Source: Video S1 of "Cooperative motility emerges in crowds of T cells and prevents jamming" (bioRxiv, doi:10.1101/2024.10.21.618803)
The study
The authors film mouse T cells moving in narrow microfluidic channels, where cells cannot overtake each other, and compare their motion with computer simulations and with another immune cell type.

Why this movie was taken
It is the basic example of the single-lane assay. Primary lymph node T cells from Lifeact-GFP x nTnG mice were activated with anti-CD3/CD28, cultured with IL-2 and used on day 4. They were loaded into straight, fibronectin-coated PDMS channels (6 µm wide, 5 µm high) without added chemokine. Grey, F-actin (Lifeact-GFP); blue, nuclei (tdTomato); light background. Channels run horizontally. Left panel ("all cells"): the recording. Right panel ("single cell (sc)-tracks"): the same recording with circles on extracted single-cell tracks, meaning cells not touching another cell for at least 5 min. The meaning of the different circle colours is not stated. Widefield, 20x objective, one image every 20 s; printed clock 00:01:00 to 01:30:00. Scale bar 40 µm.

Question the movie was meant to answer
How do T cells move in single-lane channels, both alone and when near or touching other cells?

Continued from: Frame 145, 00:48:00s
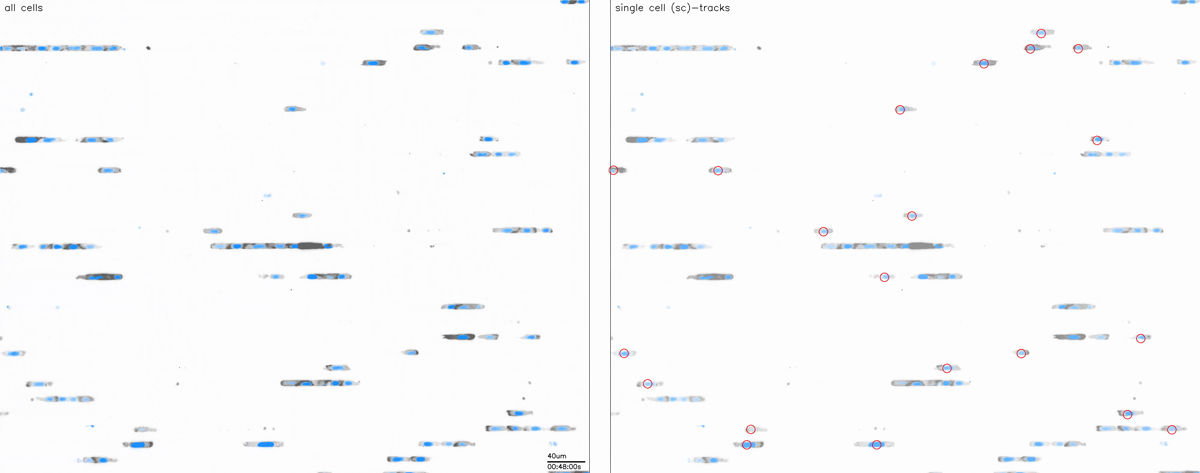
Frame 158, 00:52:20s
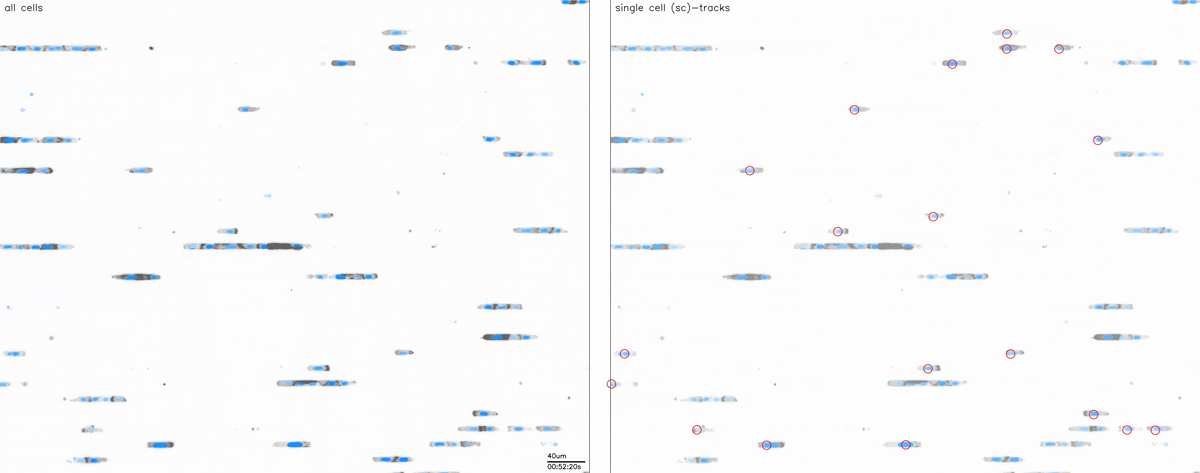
The T cells give a fresh contrast between aligned and opposed contacts. In the middle lane with the dark right-moving train, a lone cell moves right at about 12 µm/min and catches the group ahead by 50:00. That group's front, nearly stationary before, then advances at up to roughly 12 µm/min. Pushing or contact-stabilised polarity is possible, but this group also slowed around 43:40 and restarted with no follower touching it, so a restart of its own is just as likely.

In the lower lane with the dark-ended pair, the lone cell that had run right turns back around 50:00 and meets the oncoming group by 51:40. The group, which had moved right at about 14 µm/min, then almost stops, as expected when actin fronts oppose each other.

Isolated cells still turn and pause unaided. One shows Lifeact at its right end by 48:40, just as it turns, runs right at about 16 µm/min, then halts around 51:00 in open channel as the Lifeact build-up fades. Another, just above the long left-moving train, hovers until about 51:00, then heads right with Lifeact concentrated at its new front, opposite to the train in the next lane.

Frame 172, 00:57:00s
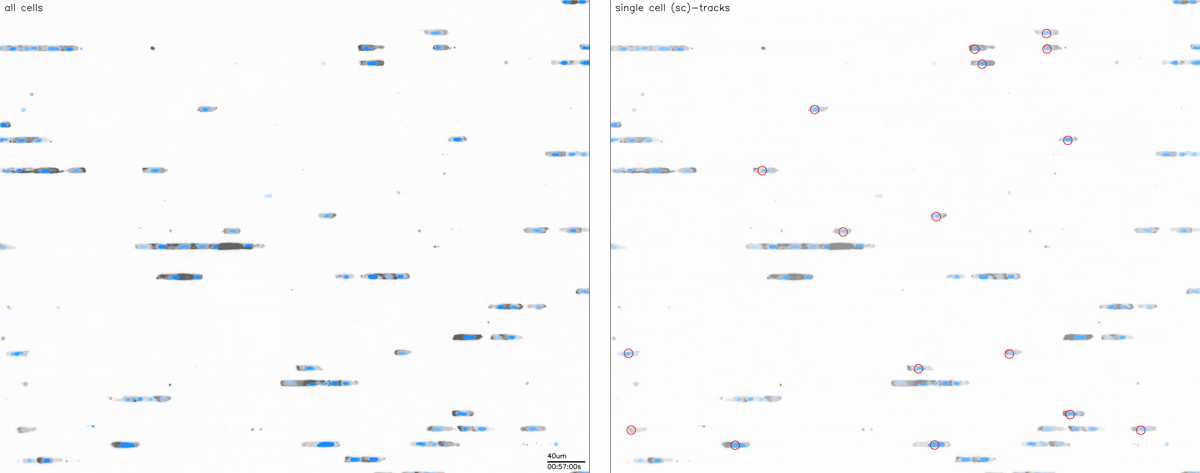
The isolated T cells again turn unaided while some trains hold direction. Near 54:00-54:40 at least three lone cells reverse, two from left to right and one from right to left, after drifts of about 12-14 µm with no visible contact. One turns with roughly 50 µm of open channel between it and an oncoming train; another gathers Lifeact at its new front, fitting spontaneous repolarisation. The near-synchrony recalls 43:00, but may be chance.

The longest train moves left steadily at about 11 µm/min without visibly lengthening, so its members' polarities are probably aligned.

In the lane of the dark right-moving train, the recent follower drops behind the group ahead, leaving a gap of about 10 µm by 57:00. The group's front still advances at roughly 10 µm/min, which weakens the pushing explanation, though lingering polarity could sustain it.

Contacts also stay reversible: near the bottom right, lone cells join a group by 54:00 and one is free again by 56:20, while two right-hand groups stretch and separate.

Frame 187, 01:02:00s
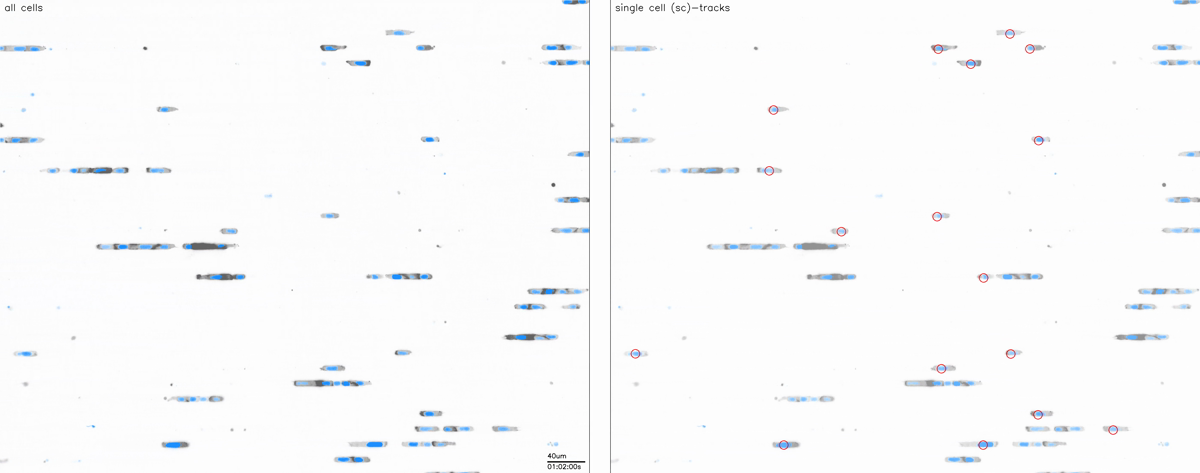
The T cells give their clearest example here of turning without contact. In the crowded middle lane's upper neighbourhood, an isolated cell moves left until about 58:40, turns right, then turns left again from about 1:01. The oncoming right-moving train is still about 34 µm away at each turn, and about 17 µm away by 1:02:00. Lifeact gathers at its right end around the first turn and at its left end around the second, as expected if an actin-rich front is rebuilt at alternate ends. At least three other lone cells reverse in open channel, in both senses and spread over about two minutes, so no shared cue is evident.

The longest train splits by 1:00:20: its front covers about 8 µm/min and its dark rear about 6, so weak adhesion again yields to a speed difference.

In a lower right lane, a dark group catches nearly stationary cells by 58:00, and the joined train then moves right at roughly 11 µm/min. This is consistent with pushing or contact-stabilised polarity. In the lane of the dark right-moving train, however, the group ahead stalls from about 58:00 to 1:00:20 while its follower closes in and touches it, so a follower is not enough.

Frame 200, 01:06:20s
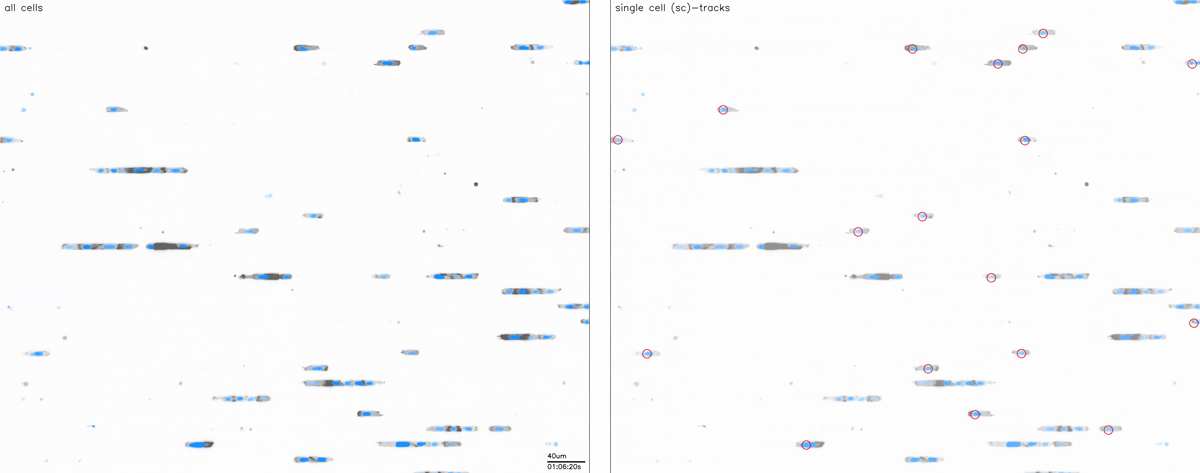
The T cells here show a head-on contact resolving in favour of a train. Several lanes above the longest train, the cell that had turned twice heads left at about 16 µm/min into a right-moving train by 1:02:40. Its nucleus stalls until 1:04:00 while the rear nuclei close in by roughly 8-10 µm, as expected when opposing actin fronts compress the cells between them. It then moves right with the group at about 12-14 µm/min. Because it stays attached, pushing and contact-induced repolarisation cannot be separated.

In the lane of the dark right-moving train, the stalled group ahead restarts at roughly 11 µm/min, leaving its hovering follower about 40 µm behind. Sustained pushing from that follower is therefore unnecessary; regained polarity is more likely.

At least five isolated cells turn in open channel around 1:04-1:06, in both senses, again favouring spontaneous repolarisation. The two parts of the longest train keep a gap of about 8-10 µm, both moving left at 8-9 µm/min, so matched polarity persists without visible contact.

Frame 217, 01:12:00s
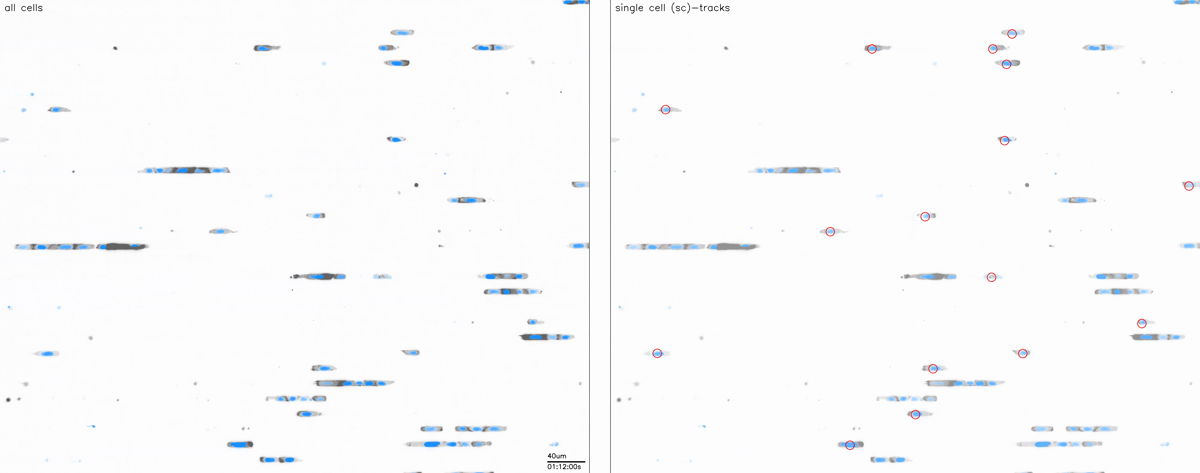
The T cells again show unstable polarity when alone. Between about 1:08 and 1:10 at least four isolated cells reverse in open channel, two from left to right and two from right to left, after drifts of about 12-26 µm. One, just above the long left-moving train, turns left and later right again, with Lifeact stronger at its new leading end, as expected if the actin front is rebuilt. Opposed senses argue against flow or a shared directional cue.

The two parts of the longest train close their gap to barely visible by about 1:08:20. Its front then briefly speeds up from about 8 to 13 µm/min, but slows to about 6 by the end, so any boost from contact is short-lived.

Near the bottom right, a group catches a lone cell by 1:08:20 as its rear portion loosens. Both parts then move left at about 6-9 µm/min, leaving roughly 15 µm between them. Contact may have prompted this turn, but the rear portion turning without a visible obstacle leaves spontaneous repolarisation possible.

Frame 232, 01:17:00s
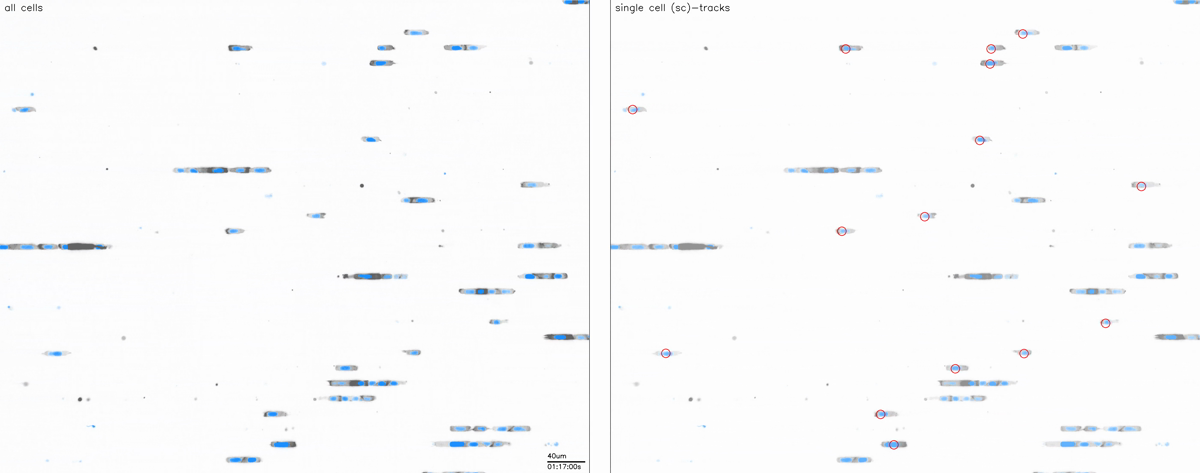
The T cells give a clean case of a moving train picking up a stalled cell. In the lane below the longest train, a dark right-moving train (about 10 µm/min) closes on a pale lone cell creeping at 1-2 µm/min and reaches it between 1:15:20 and 1:16:00. The train slows only slightly, while the pale cell then moves right at about 7 µm/min. Pushing is plausible, but contact-induced polarisation could give the same result.

Near the bottom right, the rear portion turns right and meets the left-moving front portion by 1:12:40. The joined train stalls, then runs right at about 11 µm/min between 1:13:40 and 1:14:40, so some members probably repolarised. It then slows and stretches by roughly 10 µm, its ends drifting apart, as expected if polarities diverge again.

At least four isolated cells reverse in open channel, in both senses. One goes about 30 µm right before turning back; in another, the thin end switches sides, consistent with a relocating uropod.

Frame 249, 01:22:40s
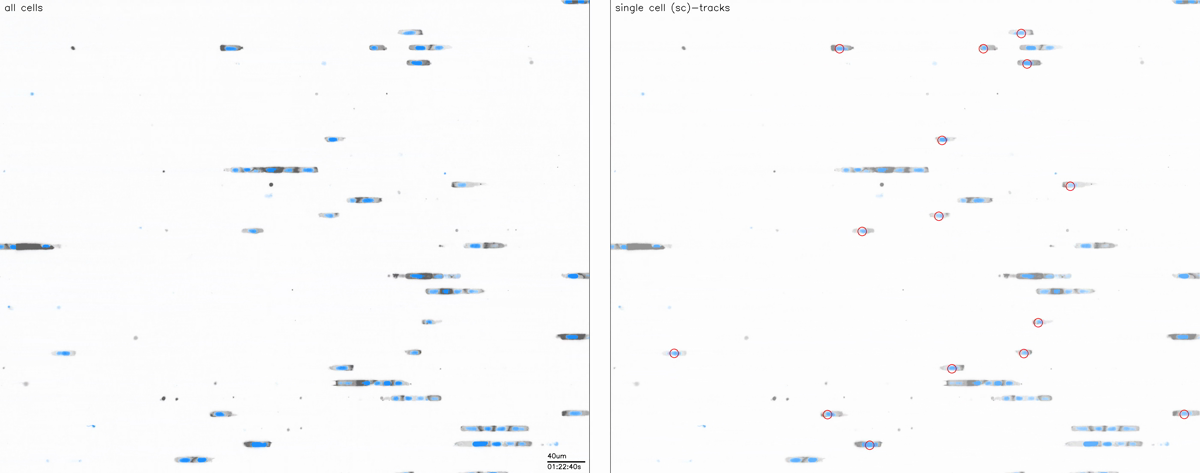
The T cells again form contacts that break, re-form and sometimes carry a partner along. In the right-moving train above the longest train's lane, the rear cells lag and a gap of about 8 µm opens by 1:18. They then run at roughly 12 µm/min, the front part at about 9, and the train is whole again by 1:21:40, as expected if weak adhesion and drifting individual speeds set its membership.

The pale cell recently picked up stays at its dark train's front, both now moving at about 10 µm/min. Pushing or its own aligned polarity could explain this.

A train near the bottom right shortens by about 14 µm by 1:19 as its right end moves back and an internal gap closes. It then barely moves until 1:21:40, fitting opposed polarities.

Around 1:20-1:21 at least four isolated cells reverse after drifts of about 12-22 µm without visible contact, three turning rightward and one leftward. This again favours spontaneous repolarisation; the near-synchrony may be chance.

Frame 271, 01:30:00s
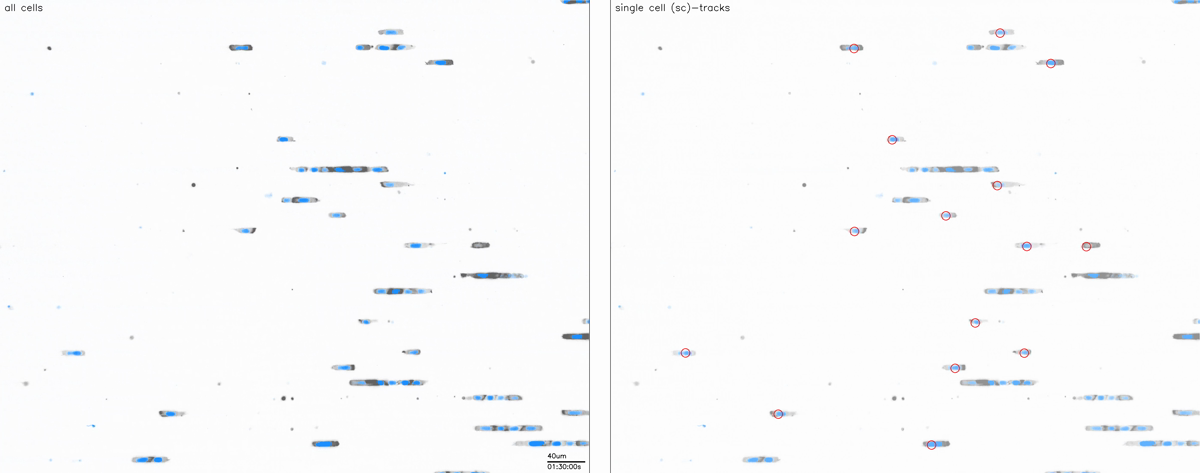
The T cells end the recording as they began, turning alone, parting and pairing up. In the lane of a two-cell group near the middle right, the pale member moves left steadily at about 8 µm/min, and a gap opens by 1:25. The dark cell then goes right about 10-13 µm, but turns left again after 1:27:40, well clear of its former partner. Parting probably reflects diverging polarity across a weak contact, and the later turn spontaneous repolarisation.

At least four isolated cells switch from left to right around 1:25-1:26 after drifts of about 10-37 µm without visible contact. A lower one drifts right only about 8 µm before turning left again after 1:27 at roughly 13 µm/min. Several of these cells have now reversed at nearly regular intervals for most of the recording, so the turning is rhythmic rather than random.

Aligned groups hold course. The long train above now runs right at 9-11 µm/min, the dark train with its pale leader at about 9-10, and the train in the next lane goes left at about 7, so no flow shared by the lanes carries them.

Overall, contact permits sustained migration, while opposed polarity stalls it. Whether neighbours push or instruct each other remains unresolved.

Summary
Activated T cells crawl as amoeboid cells filling lanes they cannot share side by side, apparently each setting its own polarity. Solitary cells ranged from hovering to 16-20 µm/min. Several swung back and forth in open channel with their own steady period (about 5, 7 and 9 min) for most of the recording, so turns that coincided around 43:00, 54:00, 1:08-1:10 and 1:25 need no common cue. Lifeact became concentrated at the new leading end at or shortly after the turn.

Faster cells caught slower ones and formed trains. Many trains moved at about 7-14 µm/min, and one two-nucleus group reached 16-20 µm/min (33:20-44:40). Head-on meetings stalled or compressed the cells (11:20, 33:00). Sometimes the lone cell then travelled with the train (1:02:40-1:06:20) or ran ahead of it (23:40-26:40). Trains also lost members: the initially longest train split around 22:20 and closed by about 26:40, and a different long train, in the crowded middle lane, split by 1:00:20 and closed by 1:08:20, suggesting weak adhesion. Different directions in different lanes exclude a shared flow. Within some lanes, loose debris moved in step with the cells, so cells and fluid are coupled there, probably because cells plug the lane. By 1:30:00, lone cells and trains still coexisted.

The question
The movie answers it partly. Alone, T cells show steady runs, pauses and often rhythmic reversals, with large differences between cells; one turned twice with an oncoming train more than 30 µm away (58:40-1:01:00). In contact, apparently aligned cells can move as fast as many solitary ones (33:20-44:40), whereas opposed cells stall until one yields (1:02:40-1:06:20). Near a neighbour, they may touch lightly and draw back (14:00), turn or join, but spontaneous turns make any effect of proximity uncertain. Speed gains after contact were inconsistent: the gain near 21:40 only restored the group's earlier pace, and none followed at 19:20. Whether contact raises average speed or persistence needs all tracks, and pushing cannot be separated from contact-induced repolarisation.

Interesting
1. At least five lone cells oscillate over roughly 10-40 µm with little net travel, each keeping its own period (for example 5.3, 7.4 and 8.9 min, varying by about 0.5 min). An internal polarity oscillator would explain this. Cancer cells on short fibronectin lanes also shuttle quasi-periodically, but they turn at the lane ends (PMC7153896), which these cells lack. Confidence in the rhythm is high and in its cause low: lane-specific fluid movement, possibly driven by other cells outside the field, could contribute. Test with tracer beads, longer lanes, and myosin II or Cdc42 perturbation.

2. In most of seven lone cells, Lifeact asymmetry followed direction by about 20-60 s, although in one cell a Lifeact spot formed at the thin rear as it turned (43:00). Actin build-up may therefore complete a turn more than start it. In neutrophil-like cells in channels, stimulated reversals also flipped direction before Cdc42 polarity (PMC8595366). Confidence is moderate, given widefield resolution and 20 s intervals. Test with fast imaging of actin and myosin II, and optogenetic Rac activation at one end.

3. Trains usually prevailed over lone cells head-on (23:40, 1:02:40), perhaps because several aligned cells sum their forces. Confidence is moderate, from few events. Test by scoring collisions against train length, and by measuring force with deformable channel walls; a polarity reporter would show whether the loser repolarises before moving back.

